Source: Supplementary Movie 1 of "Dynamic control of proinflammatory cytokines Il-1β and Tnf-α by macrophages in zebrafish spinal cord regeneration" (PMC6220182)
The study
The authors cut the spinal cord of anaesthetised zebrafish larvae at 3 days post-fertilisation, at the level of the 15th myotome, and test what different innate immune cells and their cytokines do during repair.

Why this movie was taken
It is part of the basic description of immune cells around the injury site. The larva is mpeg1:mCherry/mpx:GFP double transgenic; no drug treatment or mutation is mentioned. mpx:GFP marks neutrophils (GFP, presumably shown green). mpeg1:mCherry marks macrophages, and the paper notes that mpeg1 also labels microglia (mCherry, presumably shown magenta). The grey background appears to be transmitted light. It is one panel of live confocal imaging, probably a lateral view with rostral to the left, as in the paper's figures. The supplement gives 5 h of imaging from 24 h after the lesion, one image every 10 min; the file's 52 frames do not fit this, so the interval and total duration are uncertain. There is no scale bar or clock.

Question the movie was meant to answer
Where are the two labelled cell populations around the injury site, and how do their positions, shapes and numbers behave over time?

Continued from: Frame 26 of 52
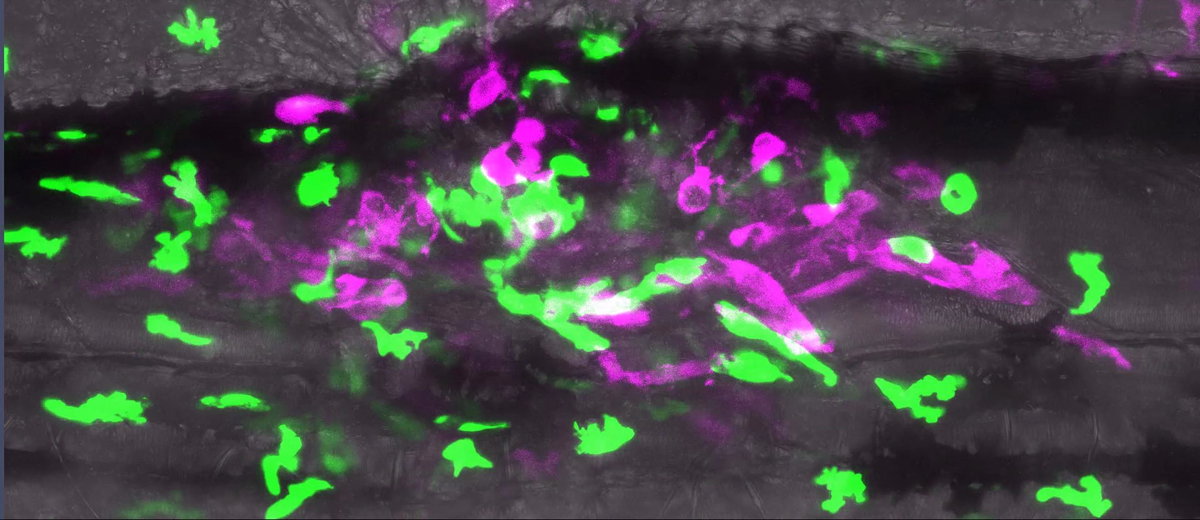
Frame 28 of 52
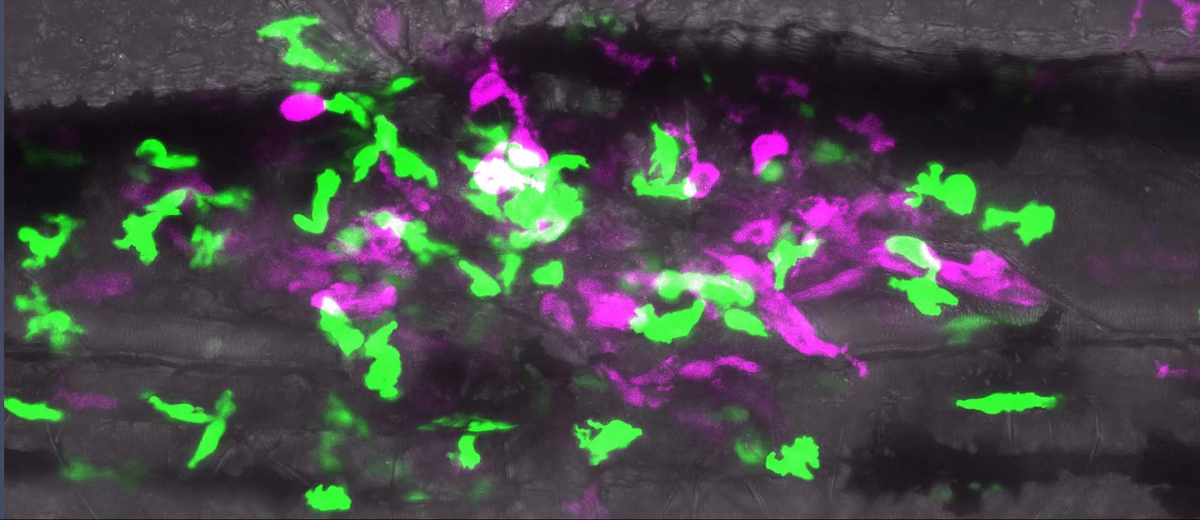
The dorsal core cluster is still active, and its neutrophils now press over or under the macrophages they had gathered around. Double label spreads over one macrophage, then a second, while the wider mass stays put. Three possibilities remain: neutrophils crawling across the macrophages, stacking in depth, or early uptake. The superficial macrophage above extends a process to the cluster, which thickens by the end; it may be following signals from dying cells, though contact with another macrophage would look similar.

The neutrophil line leading from the cluster through the core breaks up within one interval, baring the round core macrophage intact. A round overlap on the elongated caudal macrophage also lasts just one frame, so rounded outlines alone do not indicate uptake.

On the long caudal macrophage, the oval neutrophil persists but finally gains a narrow tail toward a neighbour. If the tail is its own, a rounded neutrophil on the surface becomes likelier than a sealed phagosome. The long-stationary neutrophil's ring gives way to lobed cells, with a rounded part at its old position, so renewed movement and a visiting neighbour are both possible.

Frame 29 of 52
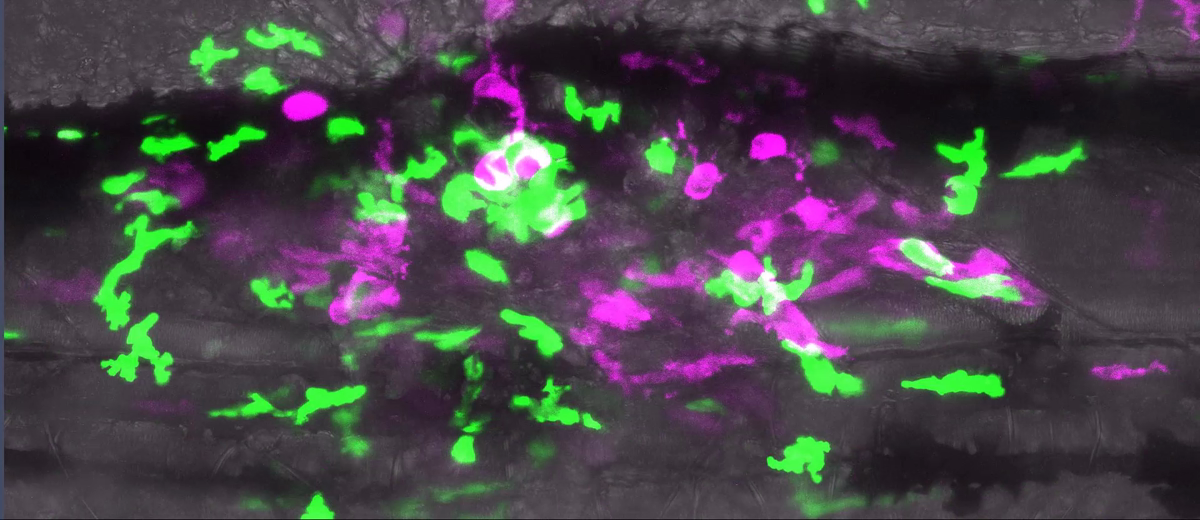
The dorsal core cluster holds together while its neutrophils rearrange around the macrophages. Two macrophage bodies that were almost wholly double-labelled are now largely clear inside, with neutrophil signal rimming them and packed beneath. This favours neutrophils wrapping around or crossing them over uptake of whole cells, and suggests the attraction is still local to this spot.

On the long caudal macrophage, the oval neutrophil persists but loses its tail and becomes narrower, while a neighbour lies separately along the macrophage. The tail probably belonged to that neighbour, so it no longer argues against engulfment, although the shape change also fits a live cell on the surface.

Elsewhere traffic stays fast. Neutrophils clear the round core macrophage, and a branched one now crosses the elongated caudal macrophage. The long-stationary neutrophil's rounded part remains, beneath a forked extension. Far caudally, a slender macrophage extends back toward the lesion from the field's edge. It lies where the small macrophage that left the flank had headed, so it is probably that cell turning back, and need not be a new arrival.

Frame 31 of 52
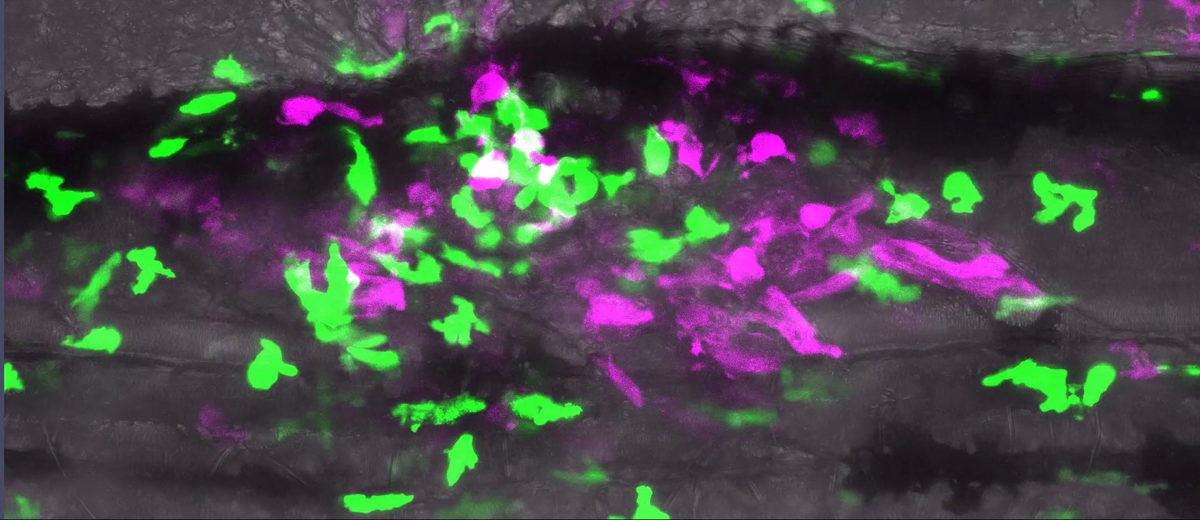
The long caudal macrophage loses its strongest uptake candidate: the oval neutrophil vanishes within one interval, and the macrophage is almost bare by the end. A surface-held neutrophil crawling off fits better than a sealed phagosome, although loss of GFP in an acidifying phagosome is not excluded.

In the caudal core, macrophages reorganise abruptly. The elongated macrophage is now shorter and separated from a rounded cell at its dorsal end, and thin macrophage signal spreads ventrally beside it, outlining a dim spindle-shaped space. A macrophage flattening over a damaged muscle fibre or debris would look like this, but nothing labels what lies inside.

The dorsal core cluster loosens into separate lobed neutrophils but persists, so the attraction is probably weakening or spreading. Double label briefly covers most of a macrophage there, then leaves two compact bright bodies, one filling only part of a macrophage with a sharp boundary. These new uptake candidates need to persist. A second neutrophil group merges over the rostral streaks of the round core macrophage.

At the rostral dorsal margin, an oval macrophage stretches a tail toward the core without yet moving. The far-caudal macrophage comes a little closer, contracts against a neutrophil, then edges away again. The long-stationary neutrophil remains after its neighbour leaves, so that extension was probably a visitor's.

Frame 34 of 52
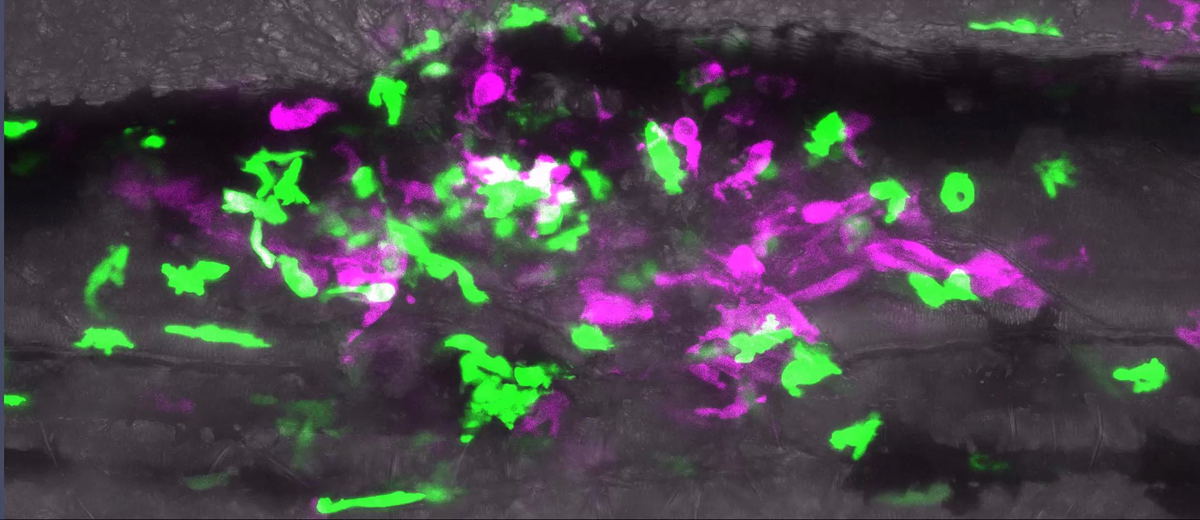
The dorsal core cluster is pulling together again, so my suggestion that its attraction was weakening now looks premature. Its loosened neutrophils pack tightly against the macrophages for two frames, then separate slightly at the edges. The two compact uptake candidates enlarge or merge, then become irregular double-labelled patches. Shifting contacts or overlap fit this better than stable phagosomes, though early uptake remains possible.

A club-shaped neutrophil keeps its bulb at the round core macrophage's ventral edge for two frames, its narrow tail outside. This suggests adhesion or partial uptake more than fast crossing, while a macrophage process appears ventrally beside it. Farther ventrally, neutrophils form a new knot next to a small macrophage, perhaps another local swarm.

Macrophages reshape in place: the rostral dorsal one largely withdraws its tail without advancing, one in the caudal-dorsal core elongates, and the thin caudal-core sheet branches at its edges beneath crossing neutrophils. The far-caudal macrophage does travel: it spreads several arms and moves off toward the tail, away from the lesion. The long-stationary neutrophil, briefly merged with a neighbour, is again a ring.

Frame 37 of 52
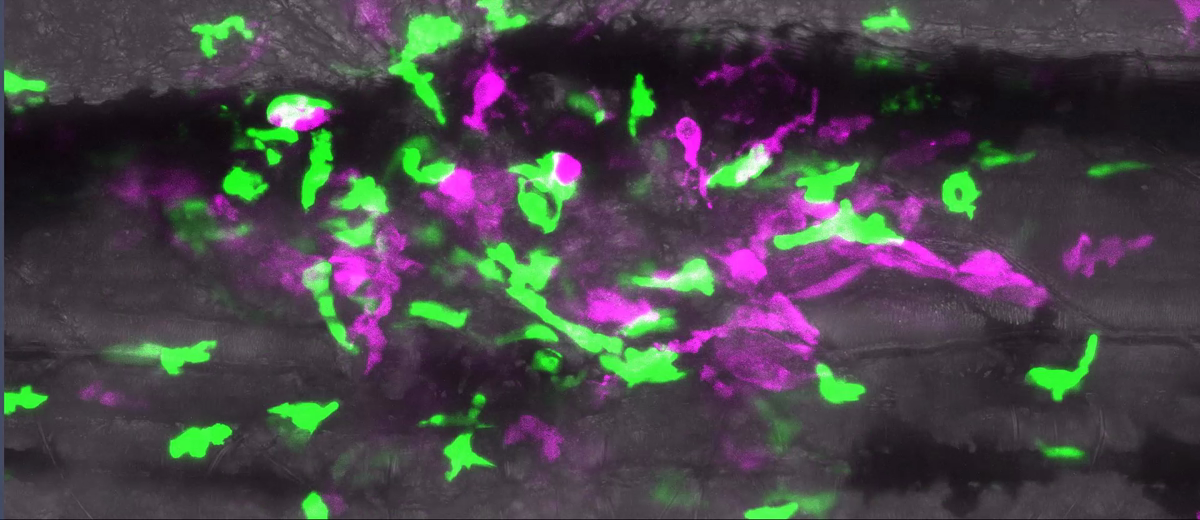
The dorsal core cluster finally resolves, after many frames of repeated tightening. Its neutrophils first close into a rosette around one macrophage, then spread into a loose band, and by the end only a few remain against rounded, mostly clear macrophages. Fading attractant, or macrophages covering damage that would draw more cells, could end such a swarm. The double-labelled patches disperse with it, so contact or overlap explains most of them better than uptake. The ventral knot also breaks up within a frame or two.

Neutrophils line up obliquely through the core for a third time, and the line persists, shifted ventrally and caudally, into the next frame. This makes a shared tissue path more plausible.

The club-shaped neutrophil leaves the round core macrophage; another arches around it and is then replaced by a slender cell alongside, favouring brief adhesion. Small, rounded neutrophil-labelled pieces appear in the ventral core, perhaps debris from a dying cell. The rostral dorsal macrophage is newly double-labelled, too recently to call uptake. The long-stationary neutrophil remains ring-like.

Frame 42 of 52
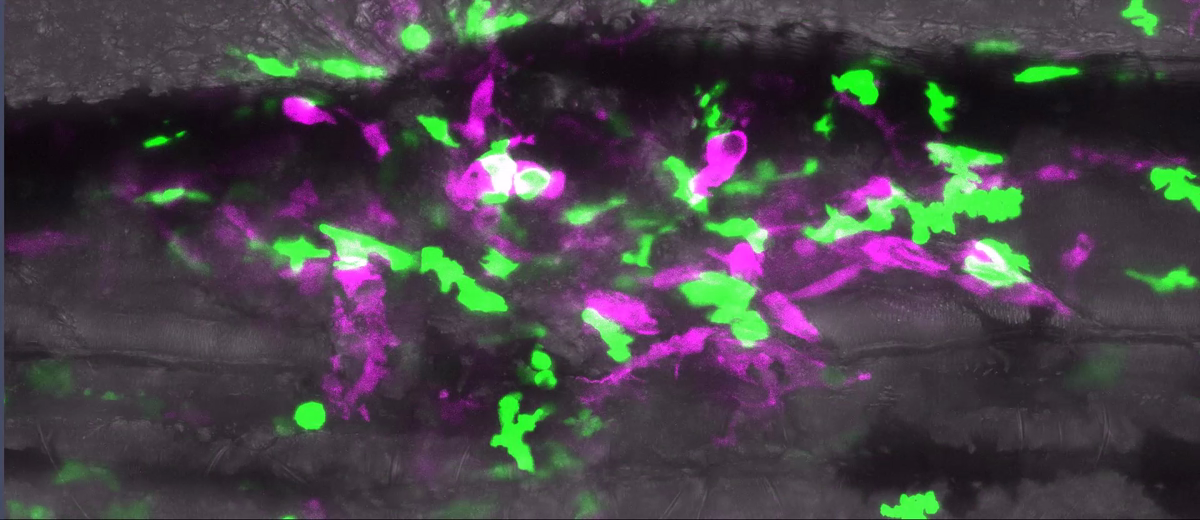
Neutrophils are gathering at the dorsal core again, so my statement that this cluster had finally resolved was premature. They return around one macrophage and curve into a crescent against it. By the end, two compact, strongly double-labelled bodies are bordered by macrophage signal. Tight wrapping, overlap or early uptake would all fit, and recurrence at this spot suggests a lasting or renewed attractant, possibly from damaged cells.

The rostral dorsal macrophage loses, regains and again sheds its double label, which favours visiting neutrophils. In the caudal-dorsal core, two thin macrophages meet and give way to one stout, rounded body that soon shows a hollow; one cell may have moved under the other or withdrawn. The round core macrophage, if correctly followed, flattens into long, branched processes.

The long-stationary neutrophil keeps its ring for three more frames, then vanishes beneath converging neutrophils that spread into a much larger mass. In wounded zebrafish tail fins, a rounded, arrested but non-apoptotic 'pioneer' neutrophil can become the centre of a swarm (PMC8298094). This cell may be acting similarly, though its arrest has lasted far longer than the roughly 36 minutes reported there. Meanwhile, a smooth, spherical neutrophil appears ventral to the rostral core and stays put for four frames, probably quiescent or dying, though unfragmented.

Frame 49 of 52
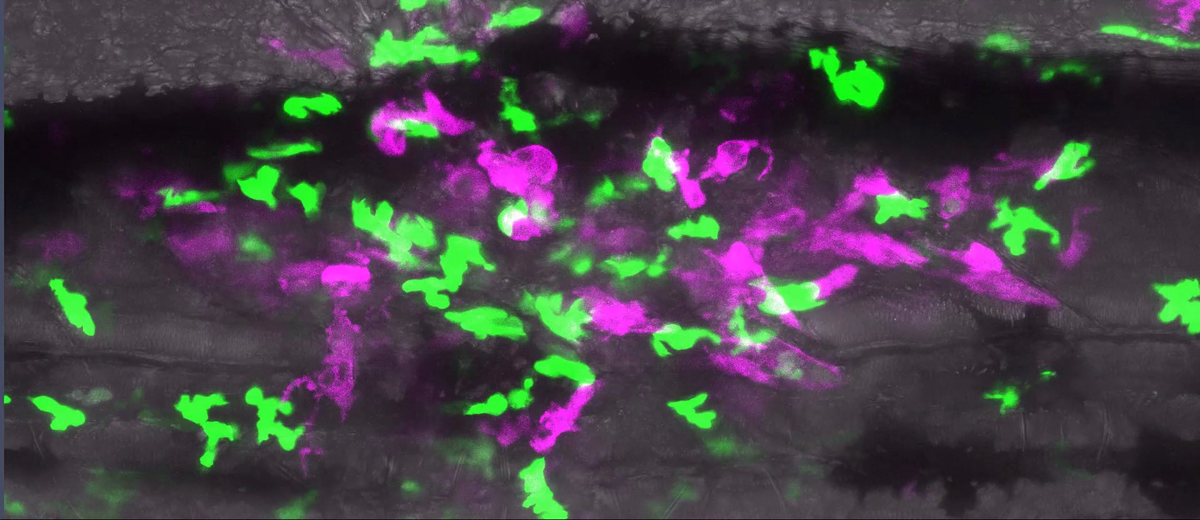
The caudal flank's dorsal side now gives the movie's best case for a macrophage taking up neutrophil material. Neutrophils crowd over the long-stationary neutrophil's position, then clear to reveal a rounded macrophage with compact neutrophil-labelled bodies inside its outline. Over the last three frames a round inclusion remains, shrinking and dimming while nearby neutrophils stay bright and the macrophage keeps its own label. GFP quenching in an acidifying phagosome would explain this. The crowd hid the uptake, however, so the material need not come from the stationary cell.

In the dorsal core, one double-labelled body is lost, while the other becomes a smooth ball that keeps its place for five frames, ending smaller, strongly double-labelled and ringed by hollowed macrophage lobes. Visiting neutrophils then obscure it, so the rounded body in a macrophage cup at the end may be another cell.

The rostral dorsal macrophage carries neutrophil label for three frames, then draws away toward the core, leaving an intact neutrophil behind: contact, probably not engulfment. It finally seems to meet a neighbouring macrophage around another neutrophil.

A ventral core macrophage compacts, then crawls ventrally and probably rostrally toward another round, stationary neutrophil, which gives way to lobed pieces. The earlier ventral sphere becomes lobed in place, favouring quiescence over death. In the caudal-dorsal core, the hollowed macrophage extends thin, branched processes, then withdraws most.

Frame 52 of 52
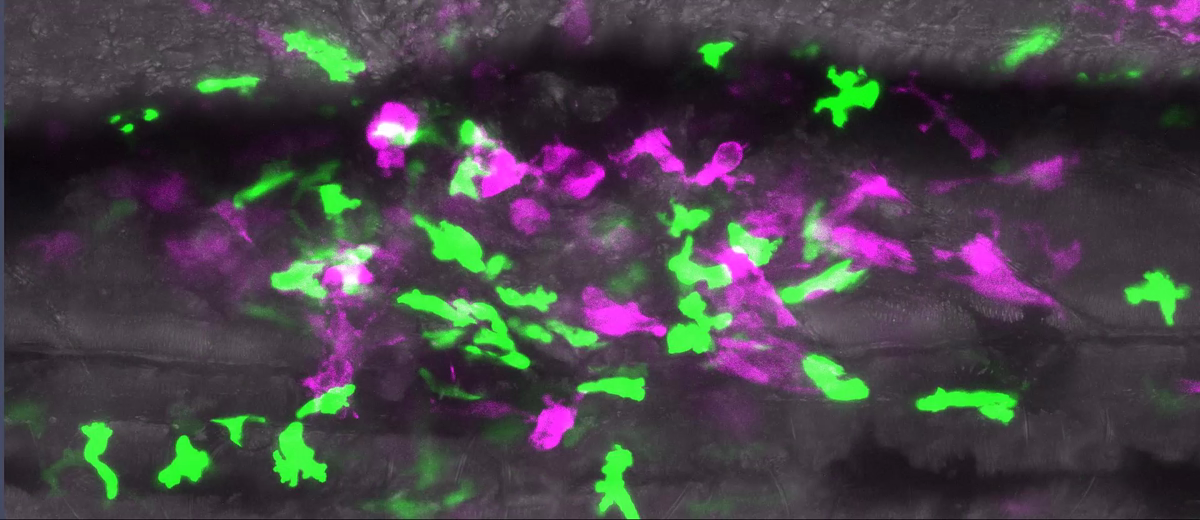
The movie ends with inflammation unresolved: neutrophils are still numerous and mobile around macrophages that mostly hold position. In the macrophage dorsal to the caudal flank, the neutrophil-labelled inclusion has now faded out while the cell keeps its label and a hollow. This fits digestion better than a neutrophil crawling off, but the macrophage itself then leaves or drops out of view, so its fate is lost.

The dorsal core candidate fails. Its rounded double-labelled body shrinks to a narrow patch, and the macrophages there are clear by the next frame before another neutrophil arrives. Departure or loss of overlap fits better than engulfment, though quenching of GFP in a phagosome is possible.

Just rostral to it, the two dorsal macrophages that had met now form one compact, rounded mass, with neutrophil label inside its outline in every frame. Pieces of neutrophil signal first trail from its edge, and a different neutrophil presses against it before a sharp double-labelled band remains. Partial uptake is plausible, but successive visitors could produce the same pattern.

Elongated neutrophils again align obliquely through the core for the last two frames. Others collect over the caudal core macrophages, while the long caudal-flank macrophages barely move. The ventral macrophage rounds up and stops advancing.

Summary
Neutrophils patrol the injured tissue while macrophages form a slower, largely resident population within it. In the first frames (nominally 24 h after injury), neutrophils crowd the presumed core. They crawl so fast, changing from lobed to forked to stretched, that few can be followed between frames: on average 27% of neutrophil area is still occupied one frame later, against 69% for macrophages. Most macrophages stay in place but extend and withdraw processes, round up or branch; a few ventral and caudal ones travel.

A neutrophil knot at frame 8 dissolves within one interval. A longer cluster builds around dorsal core macrophages from about frame 22, disperses by frame 37, then partly re-forms around frames 39–42. A lasting or renewed local attractant could explain this. From frame 31, a caudal core macrophage spreads into a thin sheet around a spindle-shaped space and largely keeps that form.

Most double label soon disappears, favouring contact or overlap over engulfment. The best exception is a macrophage dorsal to the caudal flank, whose compact neutrophil-labelled inclusion dims and vanishes over frames 46–50.

At frame 52 both populations remain, so inflammation has not visibly resolved. The 51 intervals would span 8.5 h at 10 min each, or about 6 min each if the movie lasts 5 h.

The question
The movie answers this partly. It answers position and behaviour well: both populations intermingle around the lesion, neutrophils also range along the trunk, and macrophages concentrate in the core, dorsal region and caudal flank (frames 1, 10, 21, 31, 52). Neutrophils reshape and relocate between frames. Macrophages mostly hold territory, although the caudal core and flank cells are clearly reshaped between frames 31 and 52.

Numbers are answered only roughly. Neutrophil-labelled area falls by about 30% from the first to the last six frames (9.6% to 6.8% of the field), most clearly in the core, while macrophage area changes by about 5%. This suggests neutrophils are slowly leaving, dying or being cleared, but cells overlap in depth and cross the borders, so it is not a cell count. In other larvae with this kind of lesion, neutrophils peak at 4 h and are few by 24 h (PMC13560386), so this larva is unusually neutrophil-rich or includes tissue outside the cord. Engulfment is likely in one case but unproven, and microglia cannot be separated from macrophages. One larva without an uninjured control cannot show effects on repair.

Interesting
Neutrophils cluster repeatedly around dorsal core macrophages (frames 22–36, again around 39–42). This could be swarming toward dying cells or macrophage-derived signals. I am confident of the recurrence, not the cause. Death and calcium reporters, LTB4-pathway inhibition and local macrophage ablation would test it.

Neutrophils align obliquely through the core (frames 5, 16–18, 36–37 and 51–52), suggesting guidance. The preference is not special to those frames or to the core: about 62% of elongated mid-core neutrophils lie within 30° of the trunk axis (33% expected by chance), with similar bias ventrally, rostrally and on the caudal flank. The general grain of muscle, matrix or axons is therefore likelier than a private path through the lesion. Labelling these structures and tracking cells in 3D would test it.

One round neutrophil stays dorsal to the caudal flank from about frame 8 to frame 40 while neighbours pass, often looking ring-like. Neutrophils then pile onto it (frames 41–43), and a macrophage with fading neutrophil-labelled inclusions appears at the same spot (frames 46–50). It could be a swarm-starting 'pioneer', which in zebrafish tail fins is rounded, arrested and not apoptotic (PMC8298094), later cleared by that macrophage. I am confident of the long arrest and the order of events, but not that the inclusion is the same cell. Photoconversion of that neutrophil, a caspase reporter, and a phagosome-acidity probe would separate these.

